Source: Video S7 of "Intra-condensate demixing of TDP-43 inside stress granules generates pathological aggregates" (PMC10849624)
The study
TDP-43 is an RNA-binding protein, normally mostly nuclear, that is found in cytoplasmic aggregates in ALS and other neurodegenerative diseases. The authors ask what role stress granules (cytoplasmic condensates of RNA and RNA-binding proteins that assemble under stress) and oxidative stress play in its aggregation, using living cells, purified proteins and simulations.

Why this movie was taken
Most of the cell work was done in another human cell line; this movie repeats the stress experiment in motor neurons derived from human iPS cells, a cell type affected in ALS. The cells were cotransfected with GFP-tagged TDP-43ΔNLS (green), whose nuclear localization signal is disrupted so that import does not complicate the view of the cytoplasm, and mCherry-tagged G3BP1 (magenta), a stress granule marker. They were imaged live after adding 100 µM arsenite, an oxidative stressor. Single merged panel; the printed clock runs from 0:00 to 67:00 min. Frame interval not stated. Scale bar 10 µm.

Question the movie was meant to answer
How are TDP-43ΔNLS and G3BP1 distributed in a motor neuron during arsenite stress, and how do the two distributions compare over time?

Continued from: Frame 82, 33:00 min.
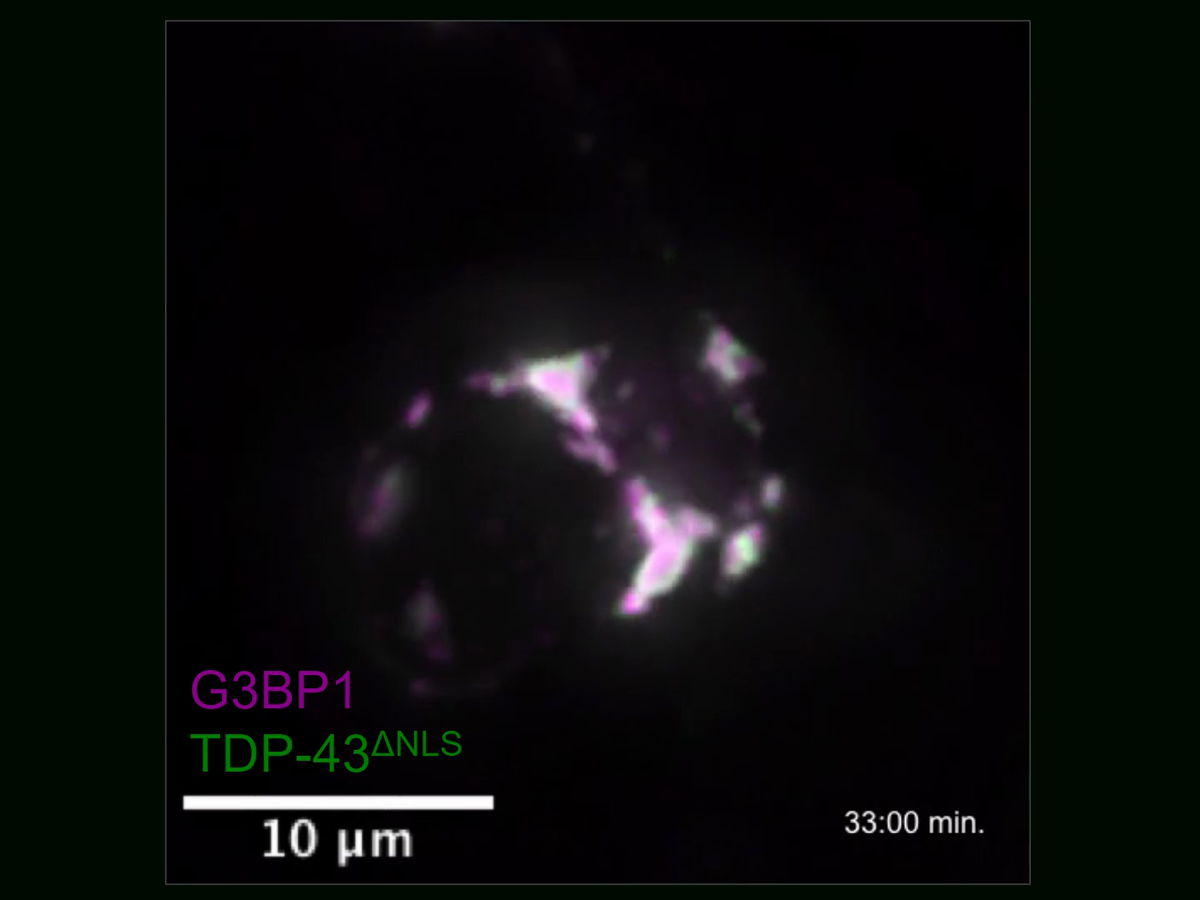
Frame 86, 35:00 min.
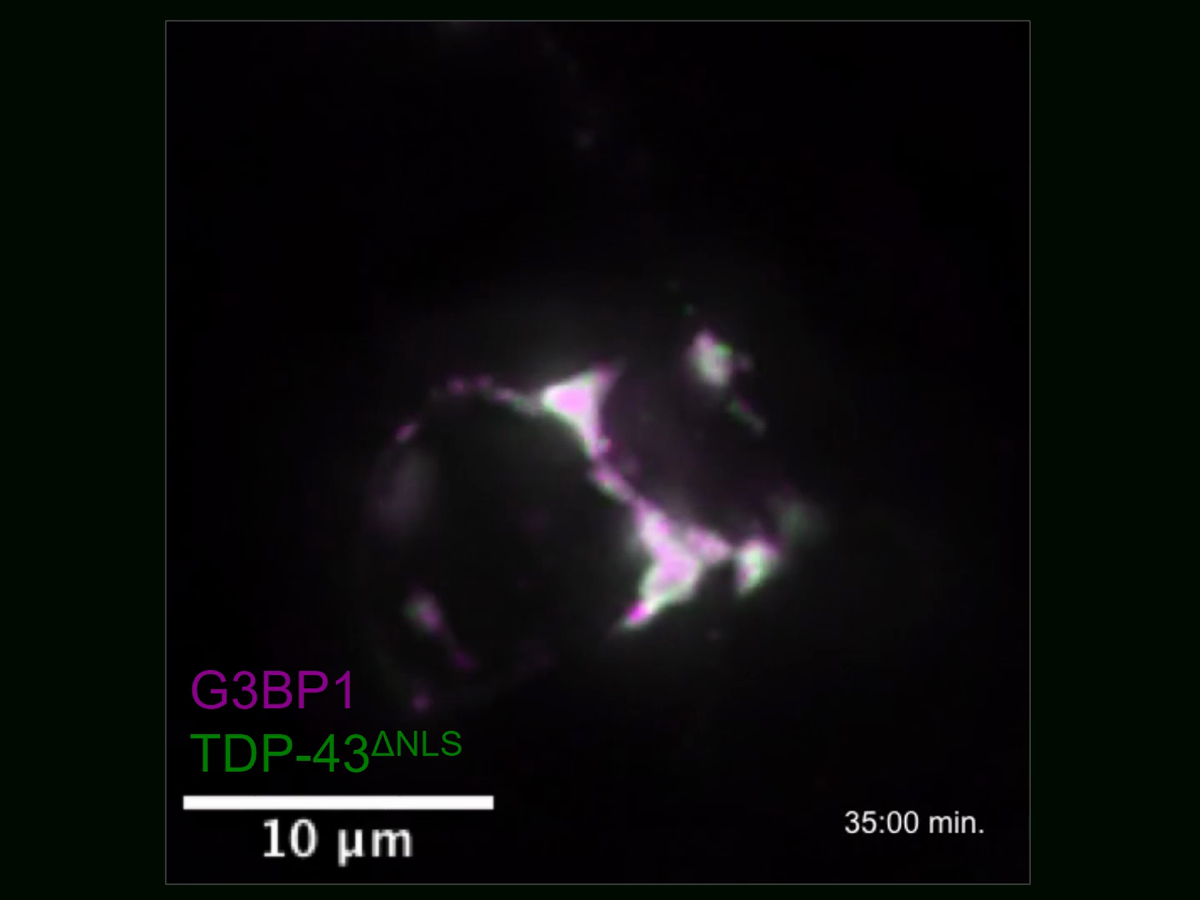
The neuron's condensates are settling into the narrow spaces around the nucleus, and their joined state is proving more durable. The three-armed body holds together through 35 min while the cell continues to shift, which favours real joining over a passing viewing angle. Its side arm now reaches the far-margin body, and the nuclear strip again links it to the cap by a thin, G3BP1-rich thread. Given earlier reversals, neither new contact can be called fusion.

The cap and three-armed body have concave sides, fitting between the round nucleus and a second rounded, granule-poor region of cytoplasm. Probably the condensates are moulded by these structures, perhaps wetting organelle surfaces, so angular outlines need not mean solidity. The few small puncta across that region fade by 35 min, through absorption or loss of focus.

TDP-43ΔNLS remains enriched in part of the far-margin body, now as a short streak, while the corner body's tail tip stays G3BP1-rich throughout. This persistence strengthens the case for internal unevenness, but the changing outline leaves demixing unproven.

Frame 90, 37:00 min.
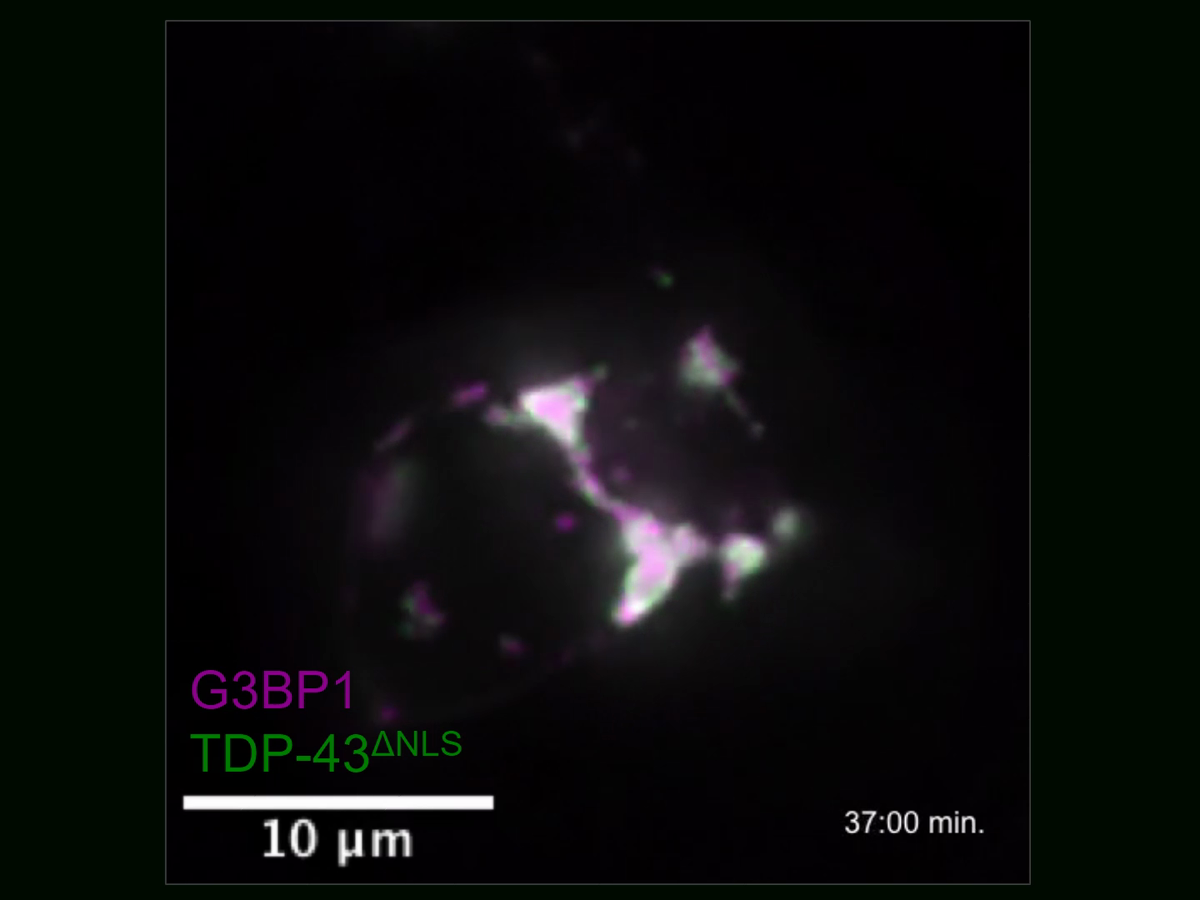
The neuron's main condensate network is holding together while its thinner parts remodel. The three-armed body persists and the thread along the nucleus stays linked to the cap, becoming smooth and continuous by 37 min. This strengthens the case for a real connection, though not for full fusion. The side arm's contact with the far-margin body, by contrast, opens by 36 min and stays open. The corner body's pointed tail shortens into a blunt lobe, which could be slow flow back into the larger body or the tail tilting out of plane.

A G3BP1-rich spot appears over the dark nucleus at 36 min and persists. It probably lies in cytoplasm above or below the nucleus rather than inside it.

TDP-43ΔNLS remains in every large body. In the far-margin body its streak gives way to a broader enrichment, with a G3BP1-richer spur. The neurite-base body is patchy too, but its pattern changes each minute, so stable demixing is still unproven.

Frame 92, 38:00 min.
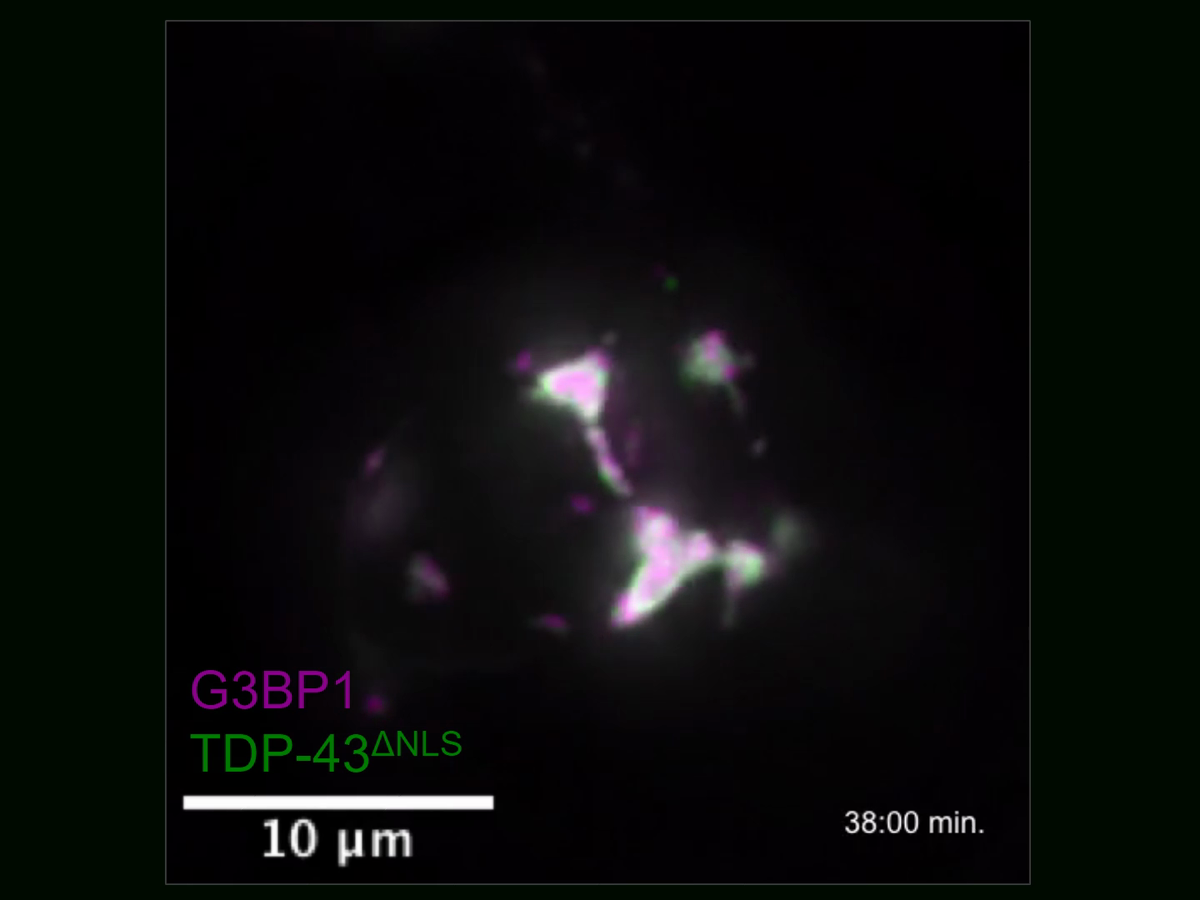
The neuron's thin perinuclear connection has come apart while its bulky condensate holds together. As the cap shifts by about a micrometre, the thread along the nucleus separates from the three-armed body, leaving a gap of about 0.7 µm, and narrows where it meets the cap. Cytoplasmic movement probably stretched a weak bridge until it parted, although rotation could have carried a segment out of focus. Either way, my earlier reading of the smooth thread as a strengthening connection was too confident. The three arms remain joined, and the side arm again touches the far-margin body, another reversible contact.

TDP-43ΔNLS still accompanies G3BP1 in all the large bodies. In the neurite-base body, G3BP1-rich spots at the tip and one corner recur from 37 min, against material richer in TDP-43ΔNLS. The corner body's tail tip also stays G3BP1-rich. This favours uneven composition within mixed granules, but not yet stable demixing, since the bodies are still moving between exposures.

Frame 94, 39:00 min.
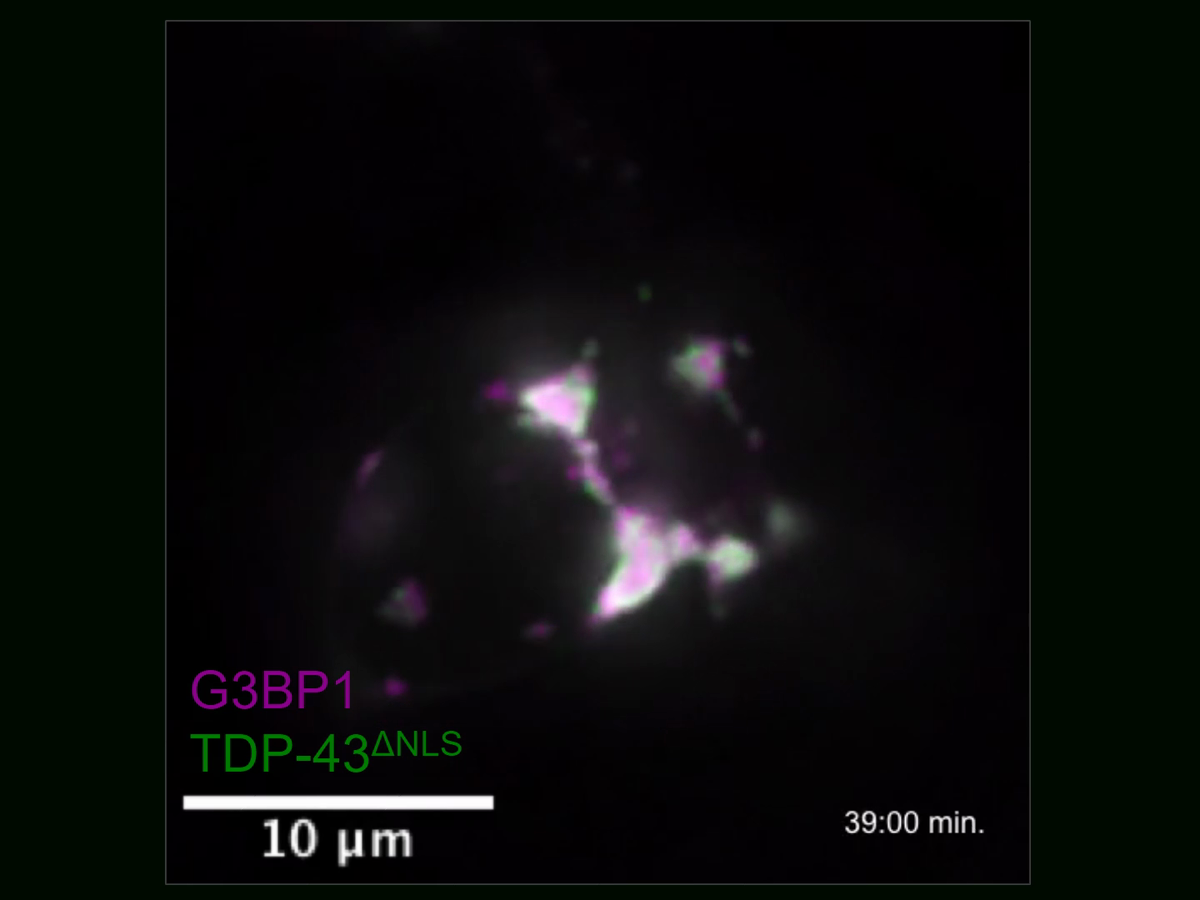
The neuron's perinuclear thread is back against the three-armed body, so the break at 38 min was brief or only apparent. The space between cap and three-armed body shortens by roughly half a micrometre, and the thread becomes shorter and more beaded, with a G3BP1-rich dot at its side. Relaxed stretching or rotation back into focus could restore the contact; neither shows fusion. The dot is probably the G3BP1-rich spot previously seen over the nucleus, now lying alongside the thread.

The far-margin body becomes rounder, about 1.5 µm across, while keeping a narrow contact with the side arm. Slow flow could round it, but it may simply be turning. It remains relatively TDP-43ΔNLS-rich, with a G3BP1-richer spur.

In the neurite-base body, G3BP1 now dominates one side and TDP-43ΔNLS the other, while the cap's TDP-43ΔNLS-rich edge lies in the opposite direction. A single uniform channel offset cannot explain both, which favours real internal unevenness, although local rotation between exposures might.

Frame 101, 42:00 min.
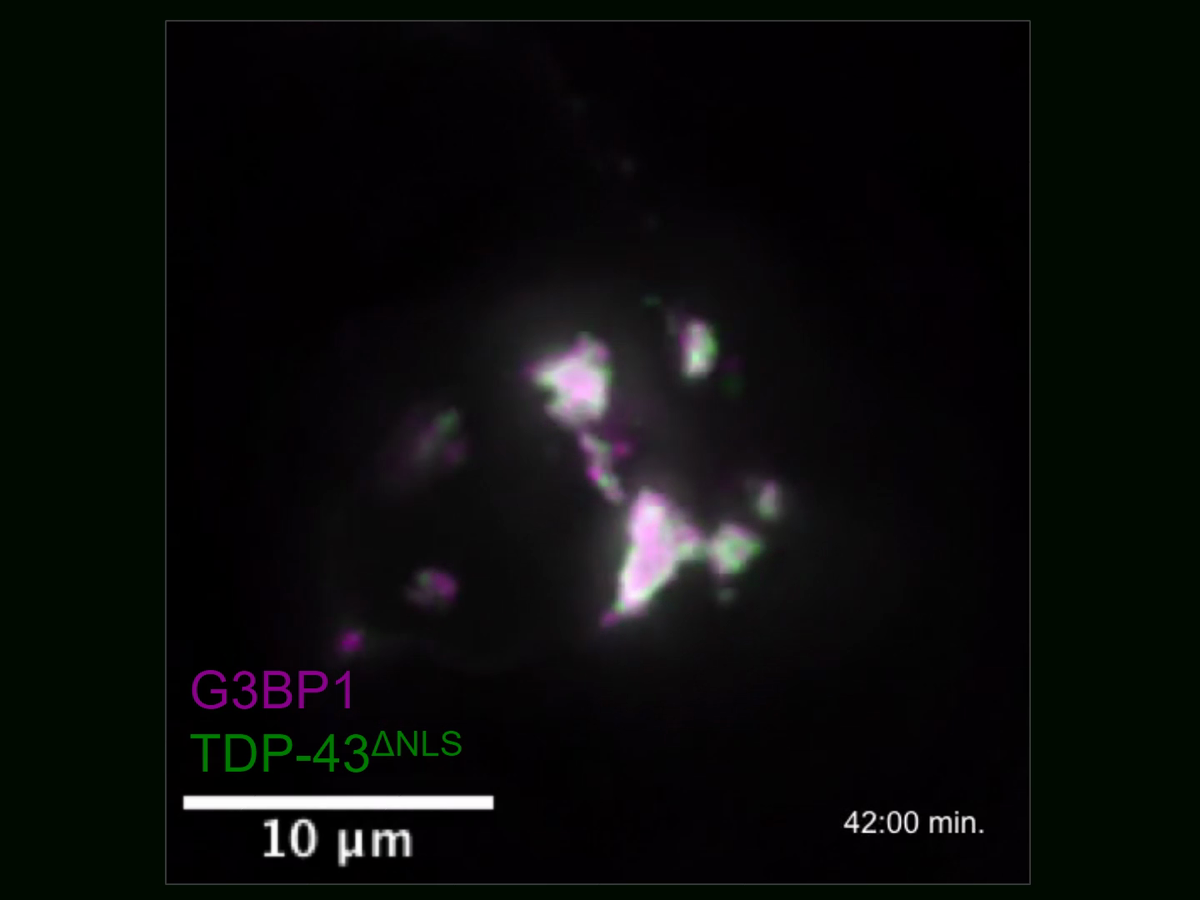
The neuron's larger condensates are smoothing and taking in neighbouring material while the thin bridge between them fails again. The three-armed body loses its waist and becomes a continuous wedge with a shorter side arm by 42 min, and the cap's fork at 40–41 min largely fills in. A G3BP1-rich punctum beside the cap at 39 min gives way to a pointed G3BP1-rich corner, possibly by joining it. Slow flow and coalescence fit this, though rotation could contribute. The perinuclear thread narrows at the cap at 40 min, parts from it by 41 min, and looks segmented by 42 min, with only slight contacts left. The far-margin body also turns angular, so its earlier rounding was not lasting.

From 40 min TDP-43ΔNLS is about a tenth lower in the core of the three-armed body than nearer its edge, with no matching loss of G3BP1. Blur or a channel offset should not hollow one protein's profile, so internal sorting gains support. A small granule over the nucleus likewise keeps a G3BP1-rich half and a TDP-43ΔNLS-richer half, similarly oriented, through 42 min. In the neurite-base body, by contrast, the two sides swap; it may have turned, but movement between exposures fits equally well, so my case there is weaker. The tail tip stays G3BP1-rich.

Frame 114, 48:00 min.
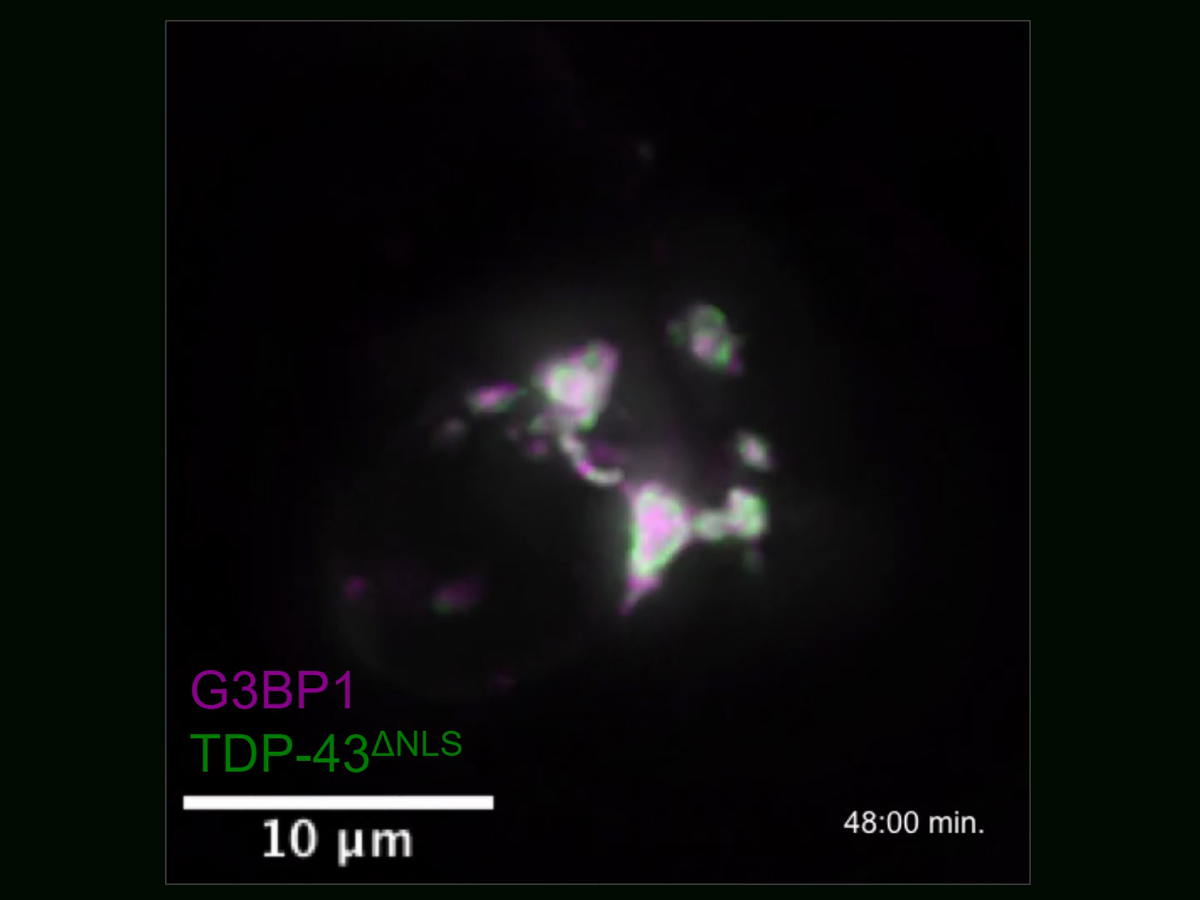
The neuron's granules are now rearranging mainly as linked pieces carried by the shifting cytoplasm, with no sign of dissolution. Small granules along the nuclear edge move round toward the cap, slowly until 46 min and then by about 1.5 µm within a minute, so cell or perinuclear movement probably brings them there rather than new assembly. The thread rejoins the cap by 44 min and holds, but curls and nearly loses the three-armed body by 48 min, again suggesting a flexible, weak link. The side arm and far-margin body stay joined as a beaded chain without collapsing into one drop, which fits slow relaxation, confinement or tethering.

Both proteins still share every large body. In the three-armed body TDP-43ΔNLS stays about a tenth lower in the core than toward its edges, on more than one side, while G3BP1 peaks in that core. Neither a channel offset nor blur should do this, so partial demixing is the likelier reading. Its tail remains G3BP1-rich. At the opposite nuclear border a punctum bright in G3BP1 but with scarcely any TDP-43ΔNLS shows until 45 min, then dims, probably leaving focus. The neurite-base body broadens and becomes dimmer and patchy, through loosening or tilting; this is not yet clear demixing.

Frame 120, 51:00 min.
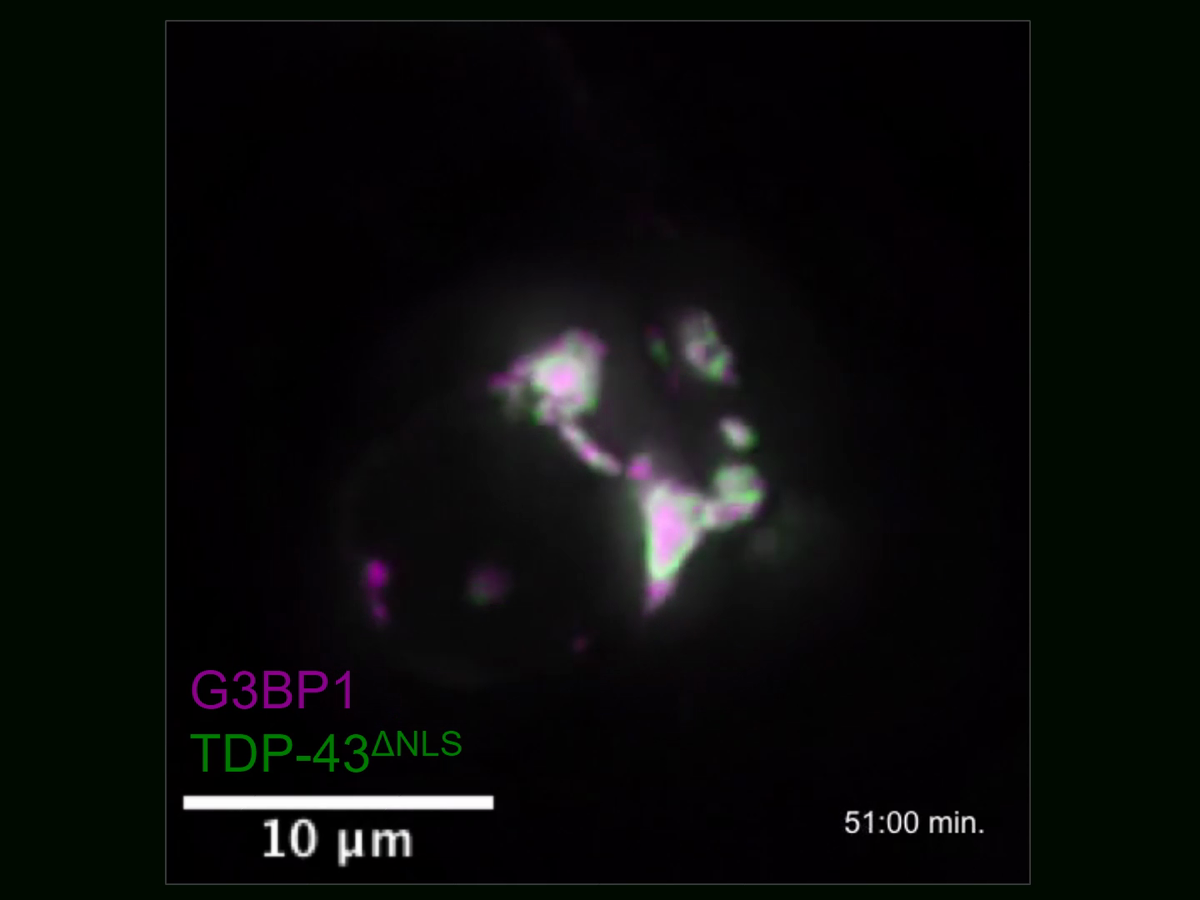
The neuron's condensates are drawing closer together, while the large ones keep a lasting internal pattern. The G3BP1-rich granule beside the cap touches it by 49 min and stays attached as a narrow spur, so the pieces have docked or partly joined without merging into a rounded body. The perinuclear thread straightens, with a G3BP1-rich dot in the gap before the three-armed body. The side arm and far-margin body fold into a shorter, lobed cluster.

The three-armed body keeps a G3BP1-richer core between TDP-43ΔNLS-richer edges on opposite sides throughout: at 50 min G3BP1 is about a quarter higher in the core than at the edge where TDP-43ΔNLS peaks, and TDP-43ΔNLS is about a tenth lower. Across all the granules the two proteins also match less closely than they did at 20 min, and no single shift of one channel restores the match. Partial demixing explains this better than offset or blur. The neurite-base body remains patchy, with a recurring TDP-43ΔNLS-rich edge.

At the nucleus's opposite border, two G3BP1 puncta with little visible TDP-43ΔNLS brighten by 50 min and persist. They probably came into focus as the cell shifted, though local growth is possible. Equally G3BP1-bright material elsewhere carries plentiful TDP-43ΔNLS, so the two proteins' ratio truly differs between granules.

